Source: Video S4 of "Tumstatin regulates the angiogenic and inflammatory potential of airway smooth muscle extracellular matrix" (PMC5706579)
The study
The authors grow human airway smooth muscle cells from people with or without asthma, treat them with tumstatin (a fragment of collagen IV) or vehicle, remove the cells, and test how other cells behave on the extracellular matrix left behind.

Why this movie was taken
It is one of four example films (asthmatic or non-asthmatic matrix, vehicle or tumstatin). Here primary human neutrophils were seeded in a chemotaxis slide coated with decellularized matrix from asthmatic muscle cells treated with 50 µg/ml recombinant tumstatin. An IL-8 gradient (100 pg/ml) is the attractant; which side of the frame it comes from is not stated. Single greyscale transmitted-light panel, no fluorescent marker; the small cells are the neutrophils. Images were taken every 30 s for 1 h (121 frames). No clock or scale bar is visible. Individual cells were tracked for path length, velocity, straightness and movement towards IL-8.

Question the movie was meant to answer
How do neutrophils move on this matrix in an IL-8 gradient: how far, how fast, how straight, and in which direction?

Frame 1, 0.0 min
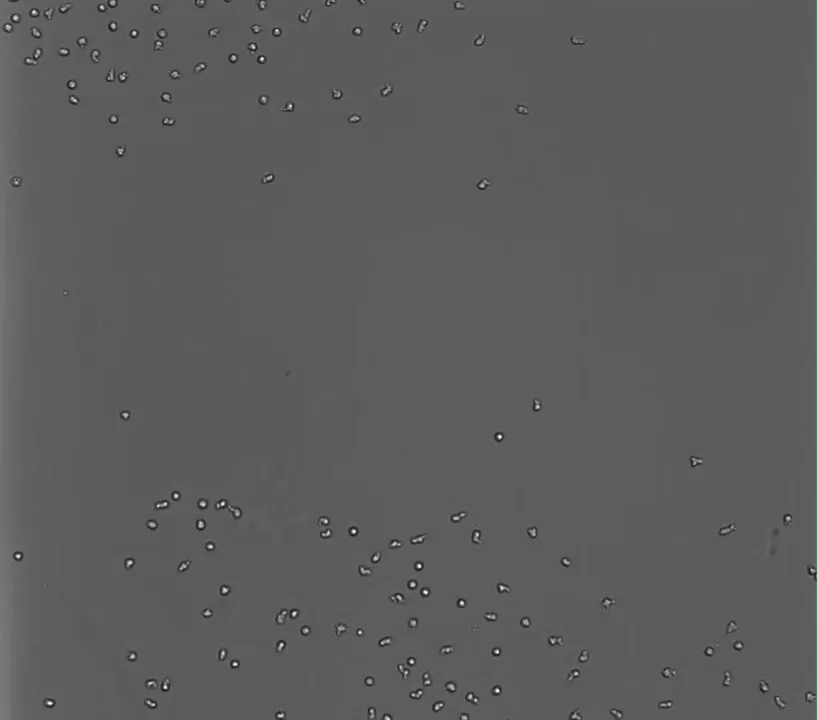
Human neutrophils lie on a cell-free matrix deposited by tumstatin-treated asthmatic airway smooth muscle. No muscle cells remain, so the muscle can act on them only through what it left behind. From other work, IL-8 binds CXCR1 and CXCR2, and Gi signalling through PI3K and Rac drives actin assembly at the front, while RhoA and myosin II contract the rear. Integrins such as Mac-1 grip the matrix, so its composition can alter speed and persistence independently of the attractant. The experiment asks whether this matrix supports fast, straight, IL-8-directed movement or slow, wandering movement.

The population is already mixed. Some neutrophils are round, smooth and refractile, suggesting they are resting or weakly attached, while many others are elongated, bent or have small protrusions, as expected once actin and myosin break their symmetry. That early activation could come from IL-8, matrix contact or handling during isolation; one frame cannot separate these. The elongated cells share no obvious orientation, and shape alone does not show which way they will travel. The neutrophils are concentrated along two opposite sides with a sparse zone between, probably reflecting uneven seeding rather than migration, so crowding on one side cannot be read as attraction to IL-8.

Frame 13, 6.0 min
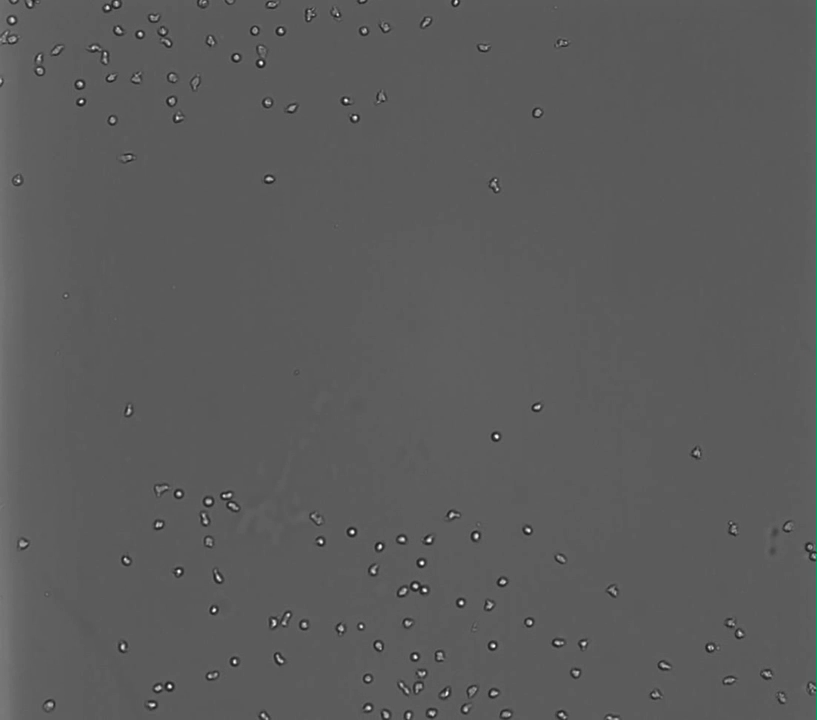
The neutrophils are remodelling their shape vigorously but turning little of that work into travel. Isolated cells put out and withdraw protrusions from one minute to the next, yet nearly nine in ten end within one cell length of where they began, and a typical cell within half a length. Active actin with little net displacement suggests that competing fronts keep replacing one another, that integrin grip on this matrix is too weak or too strong for sustained traction, or that the cells are still settling into the IL-8 field; the film cannot tell which. Human neutrophils in IL-8 or sputum gradients on a chip average roughly 7-17 µm per minute (PMC4427402), about a cell length, so this looks slow, though net displacement underestimates the path.

Neighbours shift in differing directions, and too few cells have moved a full length to judge a shared bias toward a possible IL-8 source.

Roundness needs a more careful reading than I gave it: some round cells polarise while some elongated ones round up, so it can be a temporary phase of the motility cycle. Others stay round and almost fixed throughout, probably a quiescent or poorly responsive subset.

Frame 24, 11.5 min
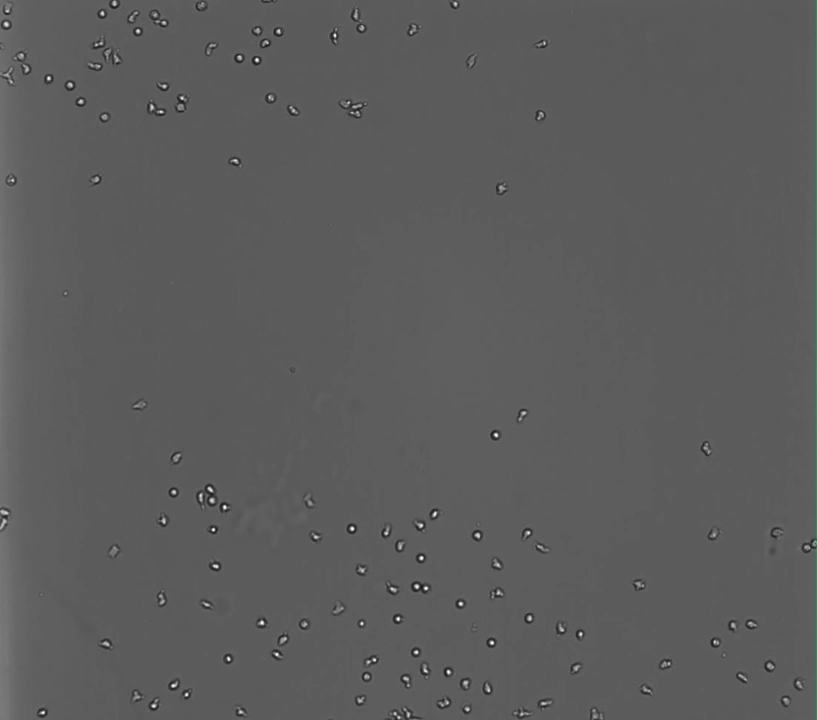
A minority of neutrophils now keep one front long enough to crawl persistently, so my earlier picture of much remodelling and little travel does not fit every cell. Two isolated cells at the edge of the upper group, and one leaving the lower group for the empty zone, each advance about three cell lengths in 5.5 min, in small steps. That is roughly half a cell length per minute, so the matrix can support traction. A typical cell still gains less than one length; many polarised cells keep reshaping nearly in place, probably because their fronts compete or their rears release poorly.

Direction still varies between cells: the upper two drift toward the same lateral side, that of the upper group's denser end, but diverge otherwise, while others head away. Even so, about three-quarters of the cells that gain a full length have a component toward that side, a first hint of a shared heading that could be IL-8 guidance but does not prove it.

In the upper group, one neutrophil reaches two neighbours by about 8 min. One of them was already elongated at 7 min, and the other already bore a small protrusion at 6 min, so touch did not start their polarity. LTB4 or another soluble cue could have acted before contact, but independent activation fits too. Several isolated round cells remain fixed, supporting a poorly responsive subset.

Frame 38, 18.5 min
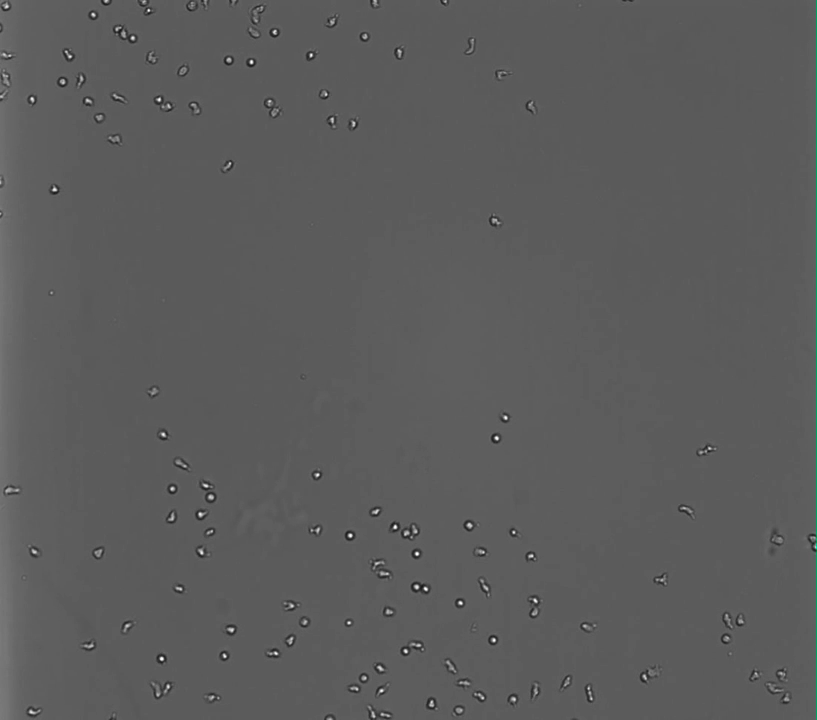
A larger share of neutrophils now keep a stable front, presumably because Rac-driven protrusion and RhoA-driven rear contraction hold opposite ends. Fewer cells are round than at the start, and half now gain at least one length in 7 min. The fastest isolated cells crawl three to four cell lengths with few reversals, again about half a length per minute. About four in five of the movers share a component toward the upper group's denser side, so a common heading is now clear in the population, although some cells crawl the opposite way. Passive flow cannot be dismissed as its cause in the upper group, where round cells slide about half a diameter toward that side and a loose particle near the same margin moves about a diameter. Round cells in the central lower group barely shift, so flow explains less there. IL-8 guidance is therefore possible but unproven.

Persistence is reversible. In the lower group, a long-quiet round neutrophil polarises by about 15 min, advances roughly one length and rounds up again.

Contact again looks indecisive. Two polarised cells touch at 14–15 min and then separate, and a crawler nearly touches a fixed round cell without activating it. Another round cell changes shape before its neighbour arrives, so LTB4 relay is possible but spontaneous polarisation fits equally well.

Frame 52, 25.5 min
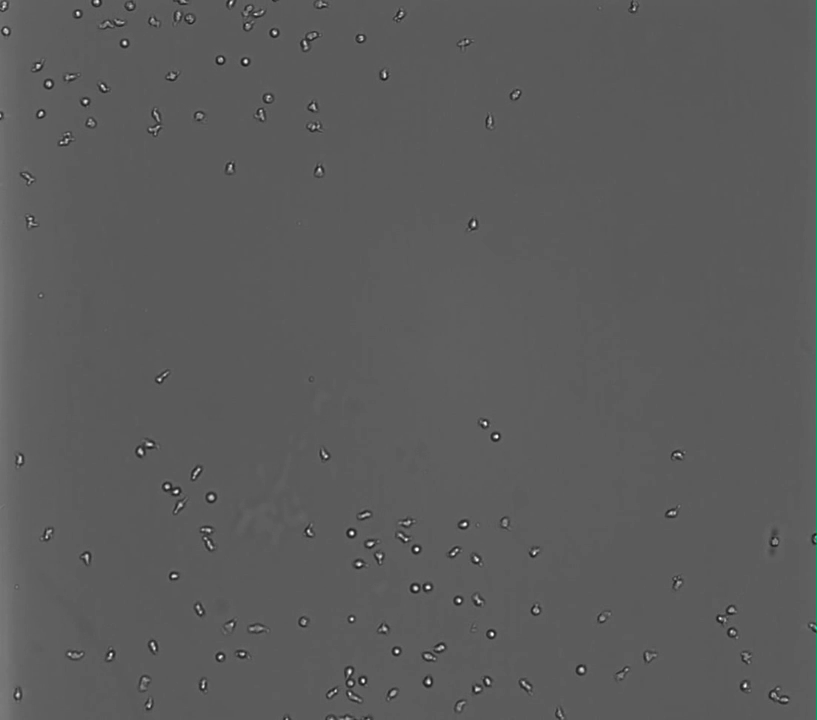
The neutrophils still split between sustained crawling and near-stationary reshaping, but directed travel is clearer among the isolated cells. Two cells at the upper group's sparse edge each enter the empty zone by about four cell lengths in 7 min, and a neighbour moves about three lengths sideways. Roughly half a length per minute again suggests that these crawlers have settled into a steady cycle of actin-driven protrusion, adhesion and rear release; a typical cell manages only a third of that net gain.

About three-quarters of the cells that move a full length shift toward the upper group's denser side, in both groups, which supports a shared bias. Round cells in the upper group slide over half a diameter the same way, so part of the bias there is passive; central lower ones hardly move sideways. Some lower-group cells go the opposite way. Cells enter the empty zone from both groups, so that axis looks more like dispersal than chemotaxis.

Contact again fails to recruit a quiet neighbour. An isolated crawler reaches a fixed round neutrophil by about 20.5–22 min and edges around it, less than a cell width away, while the round cell neither polarises nor moves. A near-touching pair of round cells also stays inert. Touch alone is therefore insufficient, and the quiet cells probably have low receptor responsiveness or weak sensing of the matrix.

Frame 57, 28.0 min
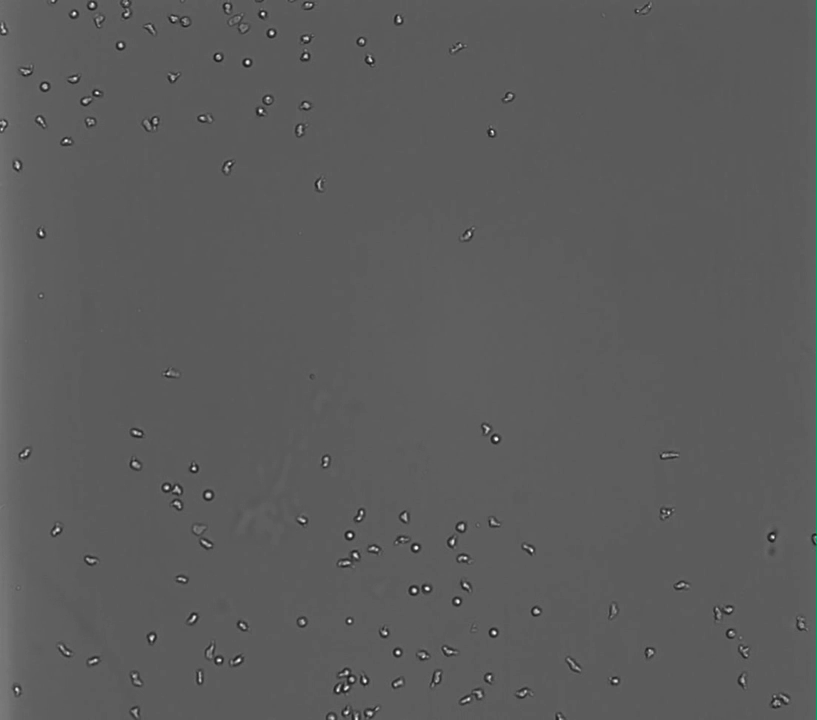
Rounding can last only a minute or two before a neutrophil polarises again, so roundness does not by itself mark an unresponsive cell. In the lower group, two isolated cells that had been elongated shortly before are round at about 26 min, then elongate by 27 min, and each shifts about half to one cell length. Neither is touched first, so a soluble cue or spontaneous Rac-driven symmetry breaking could explain them. Elsewhere, a polarised cell keeps reshaping beside a fixed round neighbour that stays inert, as does the close round pair. Brief rounding and lasting roundness therefore look like different states.

Crawlers gain only about one to one and a half lengths in 2.5 min, matching the earlier pace. Two touching polarised cells in the lower group part in opposite directions, ending over two lengths apart. Their new fronts may form away from the contact, but independent steering fits too.

Most of the few cells that gain a full length again head toward the upper group's denser side, in both groups. Some cells near that margin move the other way, however, so a common response to IL-8 remains unproven.

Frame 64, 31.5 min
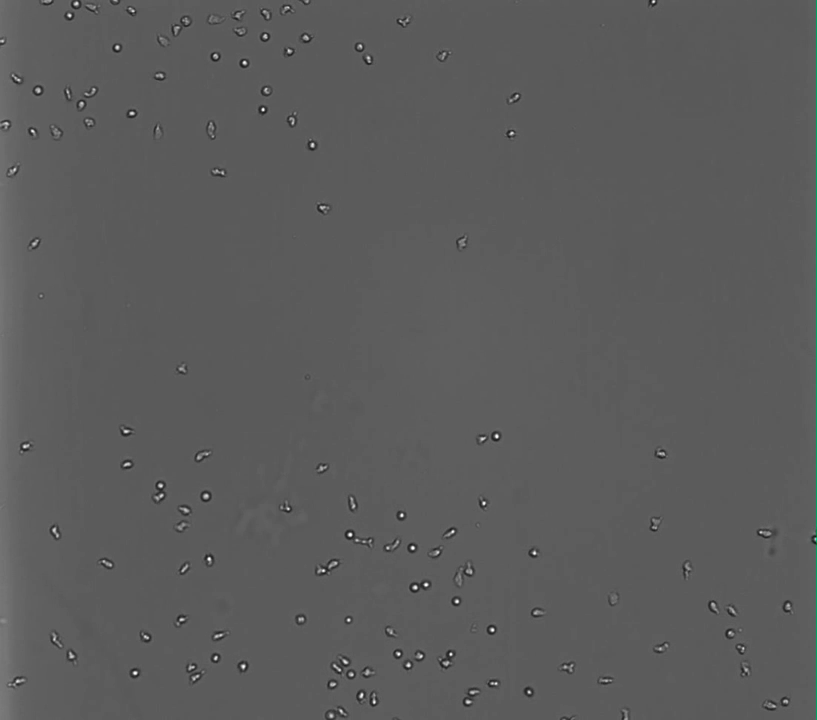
Several crawling neutrophils now pause by losing polarity, so stalling is part of how this population moves. In the lower group, one elongated cell rounds up by about 30 min and stays round. An outlying one rounds over the same time but is reshaping again by 31.5 min, and a third rounds at about 31 min after less than a length of net travel. Bright rounding probably reflects front actin collapsing while cortical myosin tension persists. Another cell turns broad and dim, which suggests flattening onto the matrix.

The most mobile cells gain about one and a half to two lengths in 3.5 min, close to the earlier pace, so persistence rather than crawling speed probably limits long-range travel.

Contact outcomes vary: two polarised neighbours converge by 30 min and remain close, another pair touches briefly and separates, and a restless cell edges around a round neighbour without activating it. Clear crawlers go both ways laterally, yet about two in three of those that gain a full length still head toward the upper group's denser side. The bias therefore persists as a majority tendency, not a rule each cell obeys.

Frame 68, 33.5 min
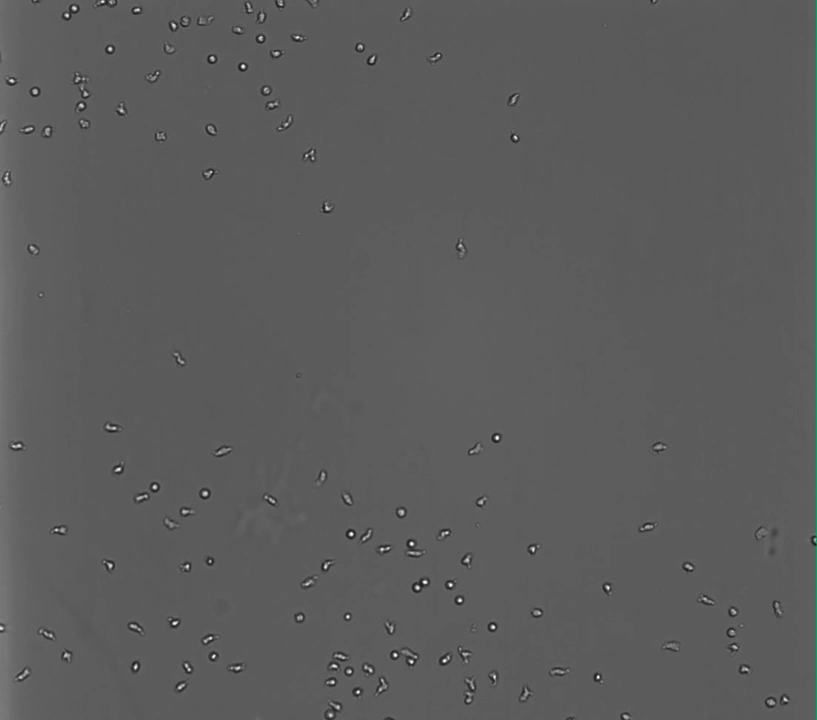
Several quiet neutrophils are switching on while others switch off, which fits reversible symmetry breaking better than a fixed split into responders and non-responders. One round cell in the lower group polarises by 33 min and rounds again by 33.5 min without travelling. Starting the polarity programme therefore does not guarantee traction. Other round cells, in both groups, now extend protrusions, while an isolated crawler near the empty zone becomes round. The flattened cell from before elongates and contracts into a compact, tailed form, so its spreading was temporary, probably until myosin contraction pulled it in.

The close polarised pair separates by 32.5 min. One crawler advances over a cell length onto a round neighbour, which remains unpolarised and at most is nudged.

Few cells gain a full length in these 2 min, so headings say little here. Round cells in the upper group slide about a third of a diameter toward its denser side and the empty zone, so passive drift still adds to any apparent IL-8 bias there. A loose particle in the empty zone also shifts sideways now, but it had wandered the other way earlier, so it is poor evidence for a steady flow.

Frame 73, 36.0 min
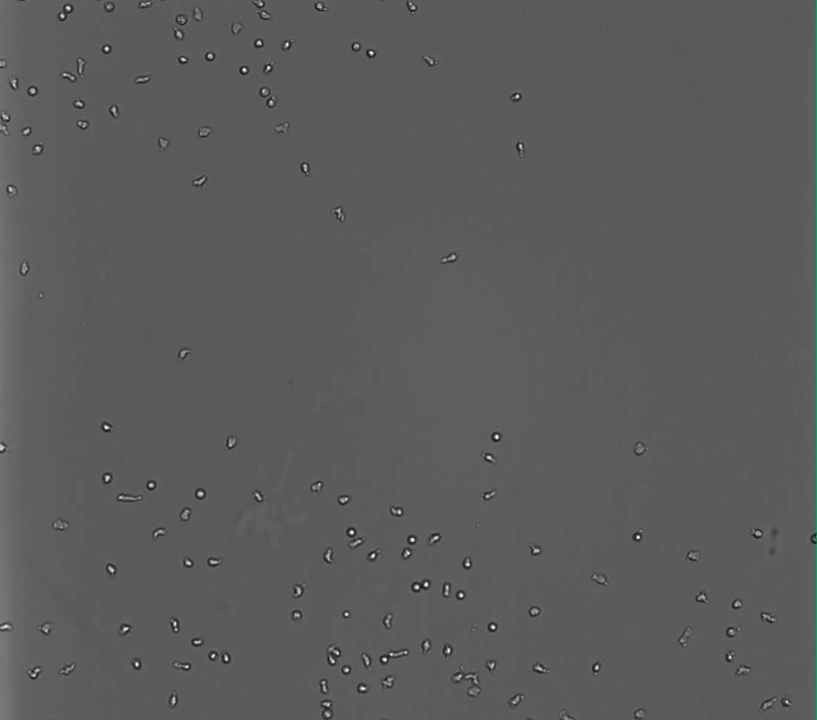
Polarity is switching faster than sustained travel in many neutrophils, and losing it need not end a run. In the lower group, one polarised cell rounds at 34 min, re-forms an axis by 34.5 min and advances about half a length by 36 min, so Rac-driven protrusion can probably restart within a minute. Two other cells show that polarity alone is not motility: a round one polarises at 34 min and stays nearly in place, while another repeatedly elongates along changing axes without net travel. Competing fronts or poor traction would fit both.

One crawler gains roughly a length while its body alternates between thin and broad, so spreading can also be part of locomotion.

Quiet round cells beside active neighbours stay round. At the upper group's sparse edge, several cells move into the empty zone but diverge laterally. Round cells drift less than a quarter length, too little to explain the crawlers' steps, though it could still bias direction slightly. IL-8 guidance remains unresolved.

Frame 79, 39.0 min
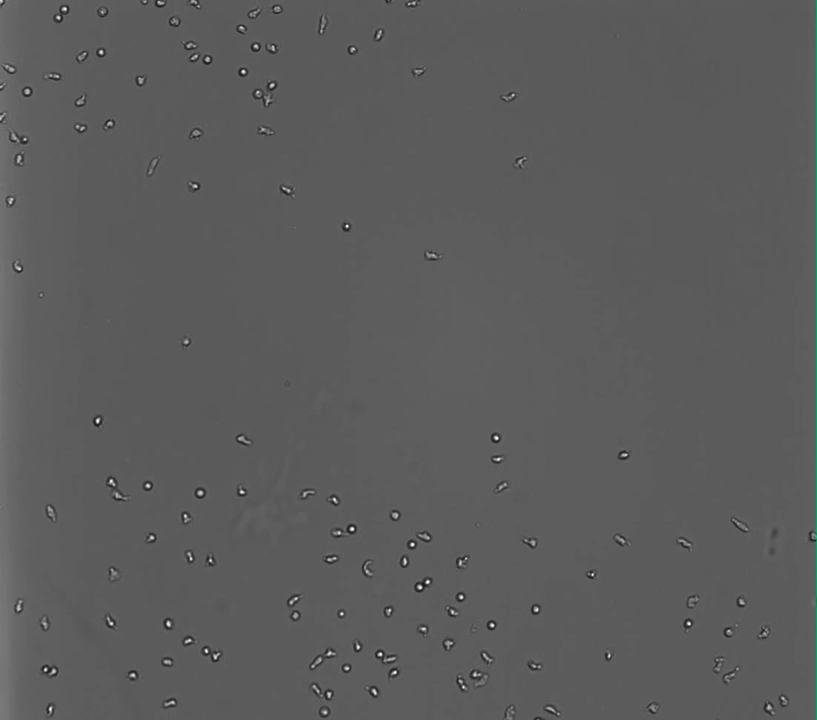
Neutrophils continue to lose and rebuild polarity without necessarily ending a run. In the central lower group, one crawler rounds briefly at 37.5 min, re-forms a front by 38 min and keeps its heading, gaining over a length in all. Directional memory, perhaps in residual rear myosin or adhesions, could outlast the visible shape, as could a steady external cue. At the upper group's sparse edge, another neutrophil heads into the empty zone, then turns sideways without rounding, so runs can also be re-steered.

A polarised cell slides around a fixed round neighbour and separates, leaving it unpolarised. An isolated round cell, by contrast, elongates by 36.5 min and advances about one length with no contact.

Several cells on the sparse side of the lower group now move toward the upper group's denser side. Their steps exceed the slight drift of nearby round cells, strengthening the hint of shared bias. Two neighbours beneath a stationary round cell move the opposite way, so IL-8 guidance stays unproven.

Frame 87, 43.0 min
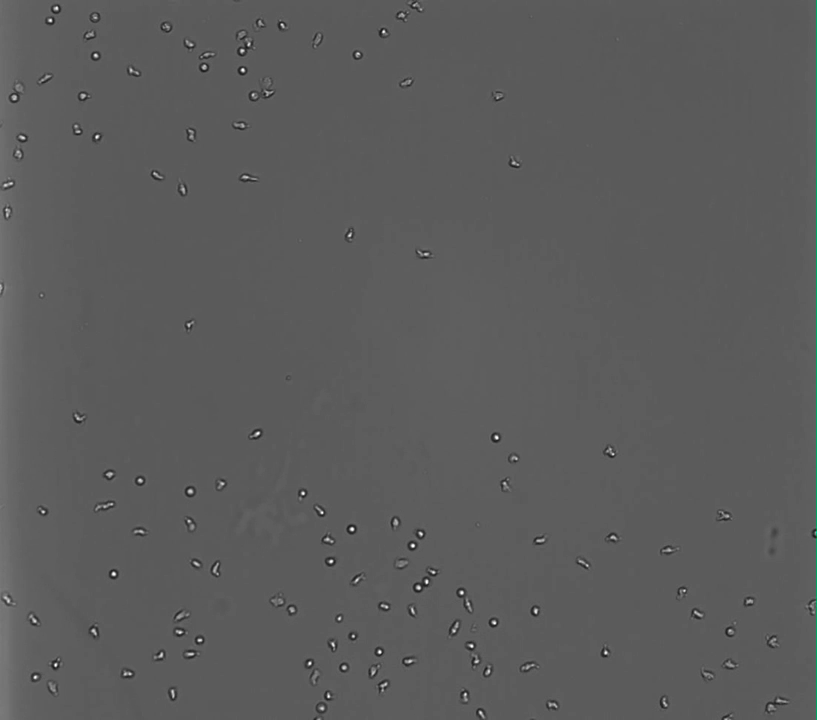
Some neutrophils run while others only try out polarity, so starting a front and gaining traction remain separate steps. An isolated round cell in the empty zone polarises by 40.5 min without being touched, yet shifts about half a length. In the lower group, a round cell extends a protrusion at about 41 min and is round again by 42.5 min, as if Rac-driven actin growth failed to engage adhesions.

One lower-group crawler covers about two lengths, meets the inert round pair by about 41.5 min and then stalls beside it. The pair stays round, so contact still does not recruit it, though it may obstruct the crawler.

Several cells on the lower group's sparse side keep moving toward the upper group's denser side, but a few oppose them. I understated drift: some round cells near that denser margin slide steadily that way by over half a diameter, while central ones hold still. Weak adhesion with flow could therefore mimic part of the IL-8 bias there.

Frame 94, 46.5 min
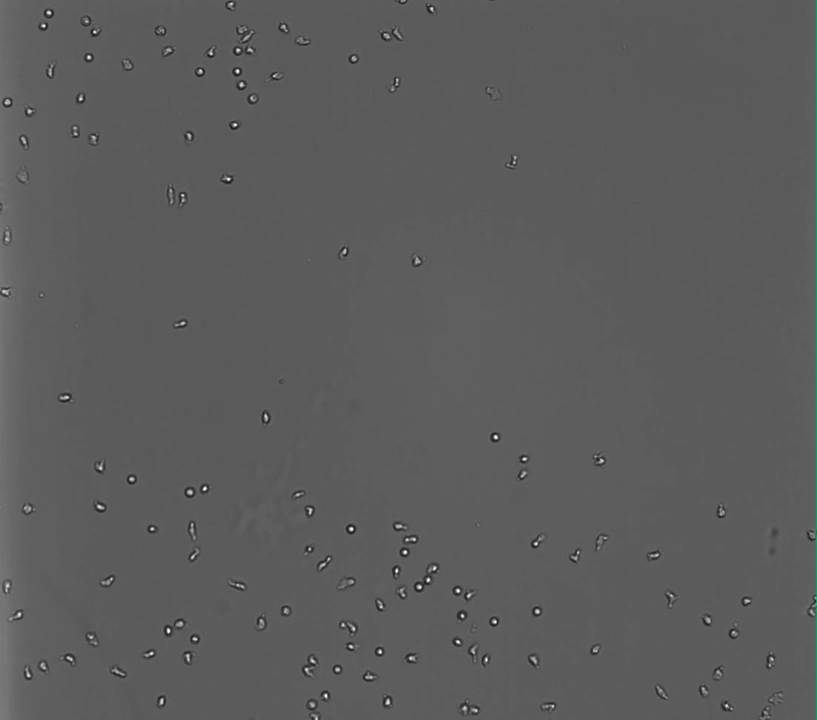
The neutrophils keep gaining and losing polarity, and restarting it still often fails to produce travel. In the lower group, three round cells elongate by 43.5, 44 and 45 min, but each moves less than a length. The first does so right beside a round neighbour that stays round, and it remains next to that cell, so whatever triggers polarity acts cell by cell, probably through local Rac activity crossing a threshold.

At the lower group's edge, another cell becomes compact at 43.5–44 min, elongates again by 45 min and advances over one length into the empty zone. A central crawler instead spreads with a ragged tail at 45 min, then contracts into a round cell by 46.5 min, as expected if myosin pulls in its rear while its front collapses.

The inert pair remains round beside the stalled crawler. About two in three movers still shift toward the upper group's denser side, with some opponents. Round cells near that margin again drift over half a diameter while central ones hold still, so flow remains a confounder for IL-8 guidance.

